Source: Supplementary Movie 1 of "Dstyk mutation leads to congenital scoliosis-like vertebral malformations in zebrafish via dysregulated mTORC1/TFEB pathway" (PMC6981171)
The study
The authors work with zebrafish carrying mutations in dstyk, which encodes a dual serine/threonine and tyrosine protein kinase, and examine the notochord, its vacuoles (large lysosome-related organelles inside notochord cells) and the spine, using live imaging, vital dyes and electron microscopy.

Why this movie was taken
It is the wild-type recording, made to be compared with a matching movie of a dstyk mutant. A living, anaesthetised wild-type embryo mounted in agarose was stained with BODIPY TR methyl ester (red), a vital dye that labels internal cell membranes. Single panel, live confocal imaging of the notochord region with a 20x water-immersion objective. The stated period is about 20 to 30 hours post fertilization, one frame every 10 min; the printed clock (apparently hours:minutes) runs from 0000 to 09:09. Scale bar 20 µm. No structures are labelled in the frames.

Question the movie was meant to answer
What happens, if anything, to the notochord cells, their vacuoles and their dye-labelled internal membranes over this period in a wild-type embryo?

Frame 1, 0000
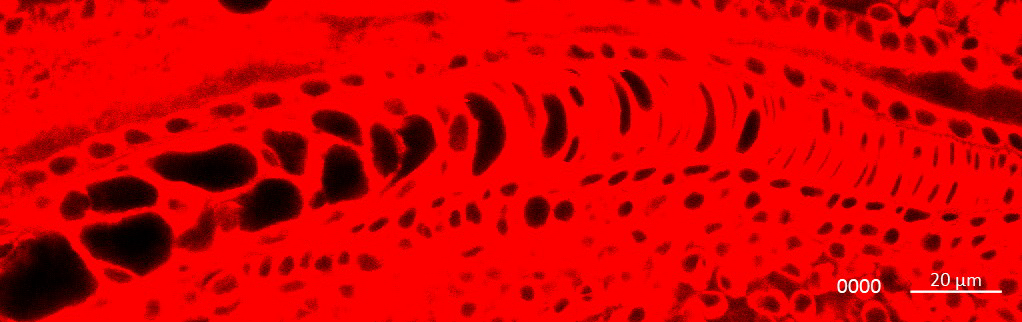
The notochord is the embryo's first axial skeleton, a rod of inner cells that each inflate a large fluid-filled vacuole, held in by an outer layer of sheath cells and the extracellular matrix around it. From other work in zebrafish, these vacuoles are lysosome-related organelles that grow by membrane delivery through late endosomal trafficking and by ion and water uptake driven by the V-ATPase. Swelling against the stiff sheath pressurises the rod, which helps lengthen and straighten the body axis. This wild-type recording sets the normal course of vacuole growth, against which loss of the Dstyk kinase can be judged.

Because differentiation runs from head to tail, one frame already holds several stages. Toward what is presumably the tail, the cells are still a stack of thin discs, with narrow unstained slits that could be flattened nuclei or young vacuoles. Midway, crescent-shaped lumens fit the curved discs, and toward the head, large rounded or angular vacuoles press together and have broken up the single-file stack. BODIPY TR stays in membranes and cytoplasm, so vacuole lumens and nuclei both appear unstained; the small regular ovals bordering the rod are probably nuclei of flanking cells. Strong signal saturation hides individual vacuole membranes.

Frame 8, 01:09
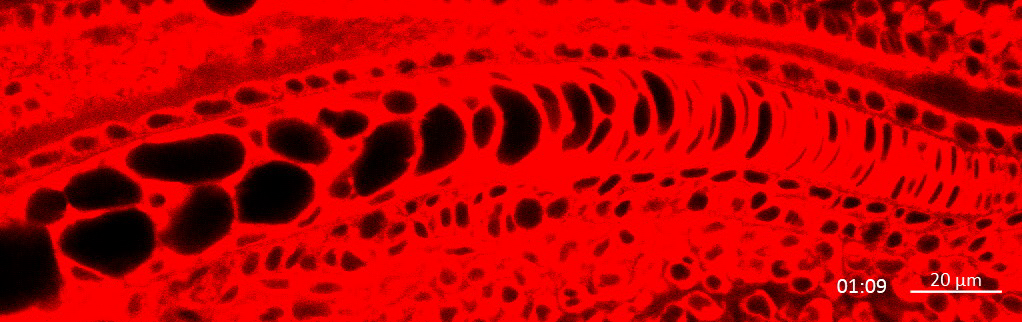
The vacuoles are inflating, and the stretch of notochord they fill is lengthening. Crescent-shaped lumens have broadened, angular ones have rounded up as if turgid, and more slits toward the tail have opened, though sharper contrast later may add to this. A landmark vacuole near the head end moves headward while the large crescent moves tailward, adding roughly 10 µm between them. A round profile in the ventral tissue hardly follows, so the crescent is sliding past its neighbours. Its approach to the discs ahead fits expansion pushing along the axis because the sheath resists widening, as other zebrafish work proposes.

In the transition zone, two lumens begin separated by a ragged, membrane-rich partition. One dims within 20 min, and by 39 min a neighbouring vacuole has elongated into that space. This could be vacuole fusion, or one cell being squeezed out of the optical plane as single-file order breaks up; a single plane cannot decide.

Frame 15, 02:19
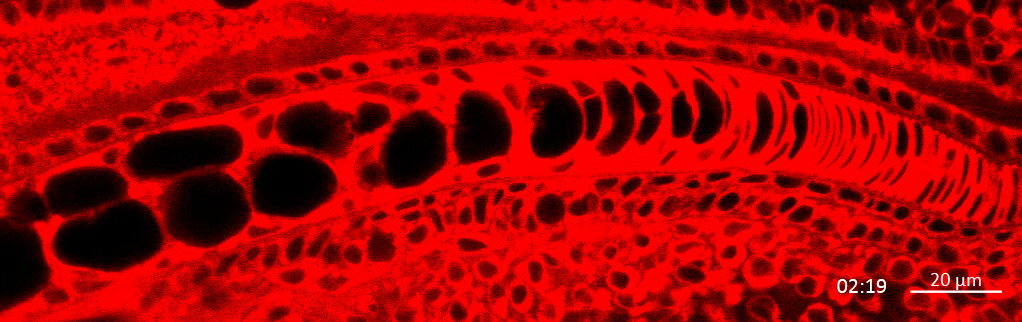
The notochord keeps lengthening as its vacuoles inflate and swing from crescents and wedges toward rounded, turgid shapes. Growth is spread along the inflating stretch: the head-end landmark barely moves, while vacuoles farther tailward shift progressively more, about 8 to 9 µm at the large crescent. The round ventral profile moves roughly half as far, so the rod is still sliding past its neighbours. Discs ahead travel about 7 µm, but the tissue flanking them also moves 5 to 6 µm. Most of their motion is therefore shared with the surrounding body, and the crescents close on the stack slightly rather than simply carrying it along.

A small lumen wedged against the headward face of that crescent narrows and dims over an hour, then disappears, while the larger vacuole rounds into the space. The wall between them turns ragged and bright specks appear at the edge, which fusion could produce. A smaller cell squeezed out of the optical plane, with a tilted wall cut obliquely, explains the fading equally simply. Slowness does not decide it, because wild-type pre-vacuolar compartments can take hours to fuse at 48 hpf [PMC7012607].

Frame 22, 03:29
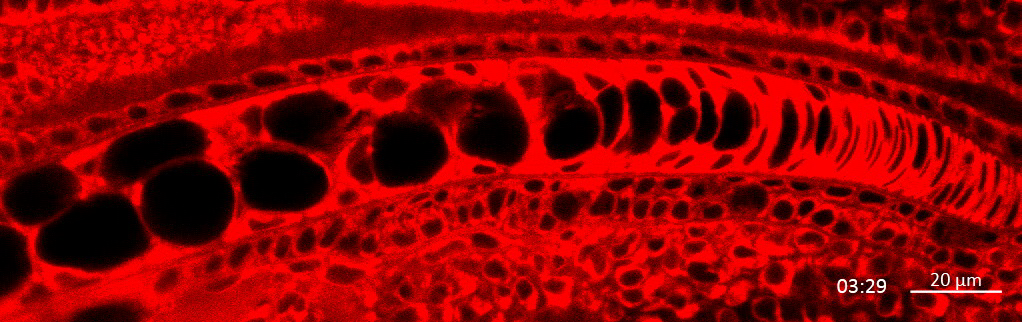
The inflating notochord cells are now rearranging as well as swelling, moving from single file toward a staggered, two-row packing. Near the head, the dorsal row slides headward faster than the ventral row, by roughly 7 to 10 µm against 3 to 4 µm, so cells slip past one another. A ventral vacuole rounds up and widens, while its neighbour domes into the gap opening between two dorsal ones. The thin membrane walls between these lumens persist, so here vacuoles press together without merging.

Midway, two vacuoles that nearly spanned the rod shift ventrally as blurred, dim lumens appear dorsal to them. Neighbours are probably bulging into the optical plane, which strengthens the earlier squeezing explanation over fusion, though a slight focus shift could contribute.

Tailward, crescents broaden and move about 5 to 6 µm, and more slits open among the discs. Elongation now pushes cells both headward and tailward from the middle of the rod.

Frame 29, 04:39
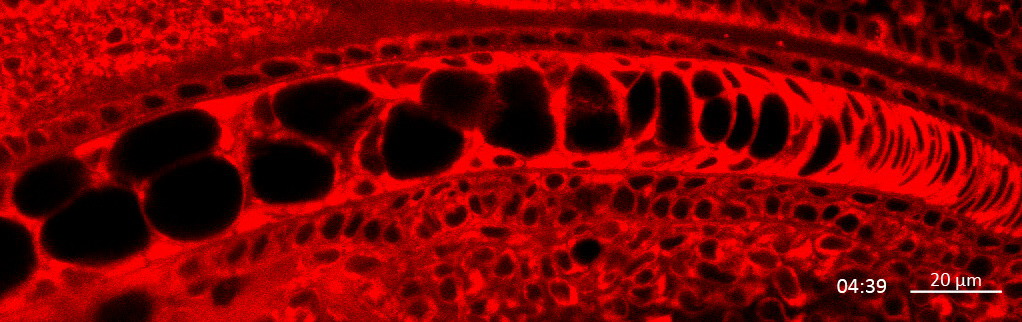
The mid-rod vacuoles keep inflating and packing into two tiers, while the head end almost stops moving. There the dorsal row shifts about 2 to 3 µm tailward and the ventral row about 1 µm, but the tissue outside the sheath moves about 3 to 4 µm the same way. Part of the motion is therefore drift or growth of the whole region, and the head-end cells slightly lag their surroundings. The large crescent advances about 8 µm against about 5 µm for its flanks, so the core is still extending through the transition zone. The mid-rod, at 2 to 6 µm, moves with its neighbours. Some disc-zone slits widen into crescents.

Midway, a hazy dorsal lumen darkens and broadens between two ventral vacuoles, probably a neighbour bulging into the plane. The next vacuole comes to span most of the rod's height as its dim dorsal part darkens, but this wavers rather than opening suddenly. The vacuole after that keeps a speckled partition from its dorsal lumen throughout. These persistent or gradually changing boundaries suggest obliquely cut, overlapping vacuoles more than rapid fusion, though one plane cannot exclude it.

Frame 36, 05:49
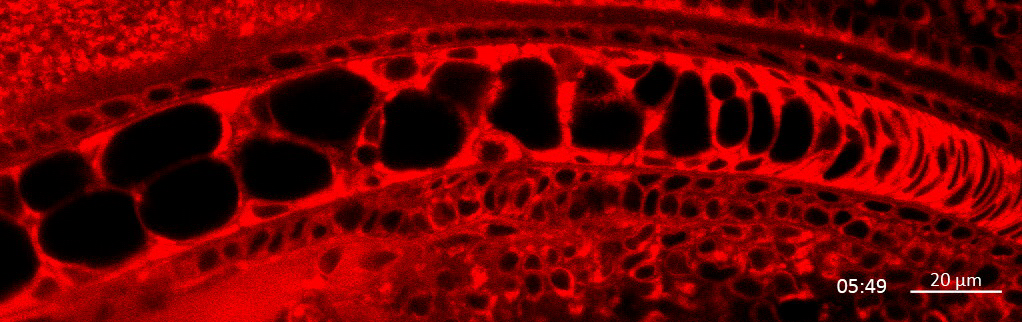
A cell on the ventral edge of the rod, probably a sheath cell, rounds up while the vacuolated cells keep inflating. Its flat nucleus is notched by 05:09 and irregular by 05:29, with a paler profile beside it. Ten minutes later both are replaced by one hazy sphere about 6 µm wide in a rim of bright cytoplasm, making a dome about 10 µm across that dents the vacuole above. The sphere is centred where the paler profile lay. That speed fits mitotic rounding, with nuclear envelope breakdown and a clear spindle region, and a dividing sheath would help cover a lengthening rod. No division is visible yet, so cell death or a neighbour bulging into the plane remains possible.

Staggering now reaches the transition zone: one vacuole is displaced dorsally and rounds up as its tailward neighbour broadens into a wedge. The crescents advance about 5 µm, roughly twice as far as the tissue beside them, while the head-end vacuoles end almost where they began, and more disc-zone slits widen. The speckled partition midway fades briefly at 05:19, then returns above a broader ventral lumen, further evidence for overlapping compartments rather than completed fusion.

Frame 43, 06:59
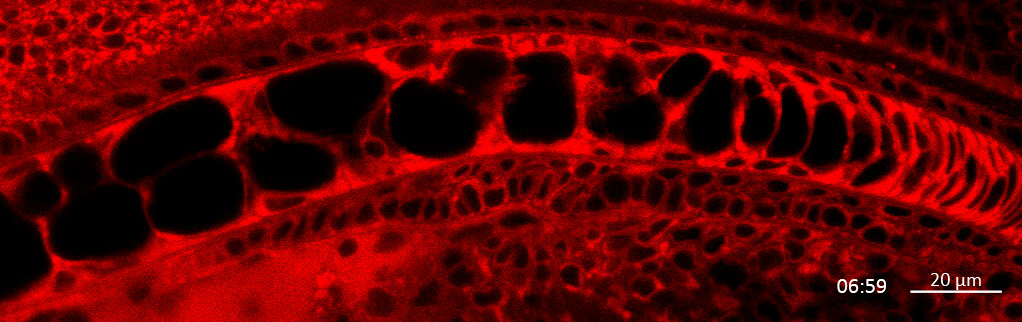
The vacuoles toward the tail keep inflating and the core keeps extending: the large crescent advances about 7 to 8 µm and the tissue around it about 4 to 5 µm, while most head-end vacuoles move only 1 to 3 µm and lag their own flanks. The dorsally displaced transition cell becomes a tight oval, growing from roughly 9 to 12 µm long behind a smooth wall, so staggering and swelling are proceeding together.

Farther headward, a large dorsal vacuole persists but shrinks in section and dims. A second lumen, already present headward of it at 05:49, darkens and rounds beside it, so the pair seen at 06:59 is two neighbours and not one vacuole that fragmented. The larger one is probably rolling out of the plane. The speckled compartment midway clears and hazes about every 20 min, in step with a change in the nuclei outside the rod, so the focal plane is swinging and these changes say nothing about fusion.

The rounded ventral cell is gone by 05:59 and the vacuole above settles into its space. A focus shift coincides, but neither the cell nor its nucleus returns when the earlier plane does. No daughter pair is visible, so mitosis remains unconfirmed.

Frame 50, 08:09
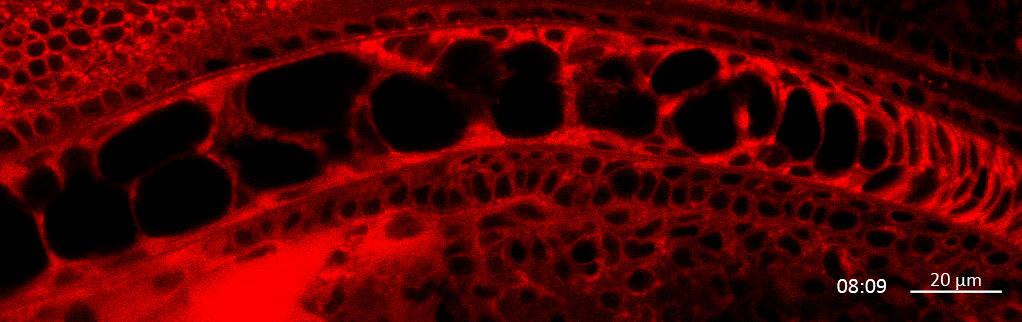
The notochord keeps lengthening from within, with vacuolated cells now pushed apart on either side of the transition zone. Head-end and mid-rod vacuoles move about 3 µm headward while the crescents advance only about 2 µm tailward. Near the head, a ventral vacuole slides past a flat, probably sheath-cell nucleus that barely follows, so the inner cells appear to shift along their casing. Between these opposing movements, the dorsally displaced oval lengthens to about 15 µm and the wedge beneath it broadens, so local inflation probably drives the separation.

At the head end, the thin wall between a small dorsal lumen and the large ventral vacuole is last clear at 07:09, and a continuous neck remains from 07:19. The loss begins with a swing of the focal plane, but the wall does not return at 07:39 and 07:49, when the earlier plane comes back. This is therefore a better fusion candidate than earlier ones, though the dorsal lumen is also shrinking in section and may simply be leaving the plane. The mid-rod speckled compartment clears and refills with the same focus swing, so it gives no evidence of fusion.

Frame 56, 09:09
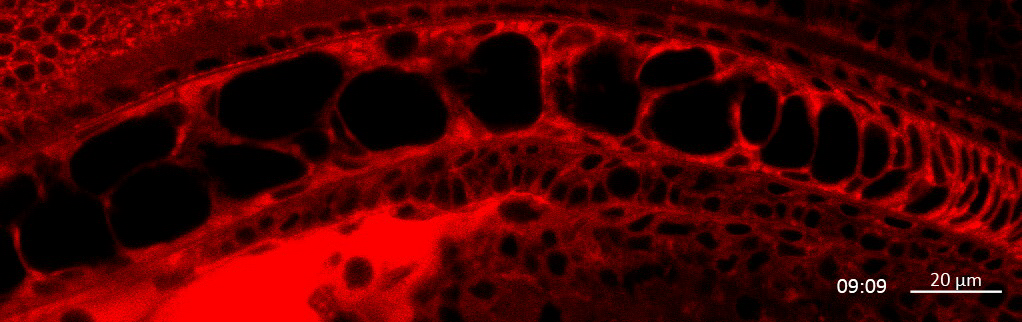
The rod keeps lengthening, now mainly by pushing its head end forward. Head-end and mid-rod vacuoles move about 5 µm headward and the dorsally displaced oval about 2 µm, while the crescents and the round ventral profile barely move and the flanking tissue shifts no more than about 2 µm. The vacuoles between are therefore probably still inflating and rearranging, though wider lumen profiles alone cannot prove it.

The wall between the transition-zone wedge and its tailward neighbour turns from ragged to mostly smooth by 08:19 and 08:29, ragged again at 08:39, and mostly smooth by 09:09. These reversals follow a repeated swing of the focal plane, so raggedness depends on where an intact wall is cut, which favours overlapping cells over fusion here. At the head end the wall of the fusion candidate does not return, but its dorsal part dwindles to a hazy remnant by 09:09, so departure from the plane still competes with fusion. The bright ventral area, perhaps lipid-rich yolk, spreads overall with a dip at 08:39 and need not mean growth.

After nine hours, most wild-type vacuoles are large, turgid and closely packed in a staggered rod, with younger discs still queued tailward. That sustained inflation without general fragmentation is the baseline for judging the mutant.

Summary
The notochord lengthens as its inner cells inflate lysosome-related vacuoles inside a restraining sheath; other zebrafish work attributes the swelling to membrane delivery and ion-driven water uptake. At 0000, differentiation is already graded: large vacuoles lie toward the head, crescents midway and thin discs toward the presumed tail. By 02:19, crescents have broadened and rounded, and the inflating stretch is sliding tailward past flanking tissue. From about 02:29 to 04:39, cells slip past one another and the mid-rod packs into two tiers. Between 04:39 and 06:59, the transition zone joins in: one cell is displaced dorsally while its neighbour becomes a wedge, and further disc-zone slits open. From 06:59 to 09:09, these cells broaden further and the headward vacuoles shift headward, while crescents barely move after 08:09. Head-end vacuoles roughly double in section or less, mostly before 03:29, whereas a followed transition-zone vacuole enlarges at least fourfold. Local swelling probably drives the lengthening, as ablation and V-ATPase inhibition suggest in other zebrafish work [PMC8327291], although this movie does not measure pressure.

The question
Wild-type notochord cells progress from discs through crescents to large, rounded, closely packed vacuolated cells. Their vacuoles enlarge and remain mostly smooth-walled, while the dye-labelled membrane and cytoplasm between them are reduced to narrow partitions. Comparing 0000, 02:19, 04:39 and 09:09 shows this best. The dye signal fades steadily from a saturated start, which exaggerates slit opening and thinning, but fading is too small an effect to explain the growth of the large vacuoles. General fragmentation or lasting accumulation of membrane inside the lumens is not seen; ragged or hazy boundaries come and go, and from 05:59 they do so with a focal plane that swings about every 20 min.

The movie answers clearly for vacuole growth and packing, but only partly for internal membranes. Early saturation hides thin walls, one plane cannot separate fusion from overlap, and the dye does not identify trafficking compartments. It says nothing about Dstyk by itself; in the matching mutant movie a few large lumens sit among many small ones.

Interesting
1. Single-file cells become staggered, visibly at the mid-rod by 04:39 and in the transition zone by 06:59. Inflation in a confined tube may force neighbours to slip. The rearrangement is fairly certain, its cause is not. V-ATPase inhibition with three-dimensional tracking of sparsely labelled cells would test whether swelling is needed.

2. Most ragged partitions and hazy lumens fade and return, as overlapping vacuoles and a moving focal plane would produce. The head-end neck from 07:19 is the main exception, because its wall stays away when focus returns, though the dorsal lumen also shrinks. Slow change does not exclude fusion, which can take hours in wild type at 48 hpf [PMC7012607]. Fast z-stacks with a vacuole-membrane reporter and mosaic cell labels would show whether compartments join.

3. Displacement looks tailward early and headward late, but the flanking tissue drifts too. Measured against it, head-end vacuoles lag or slide headward throughout, least around 01:09 and 04:39, while the crescents lead tailward until about 06:59 and then barely outrun it. The core may thus extend from the middle along its casing without any reversal of the push. Confidence is moderate for the relative motion and low for the cause. Tracking core, sheath and somites together, then ablating a few vacuolated cells, would test this.

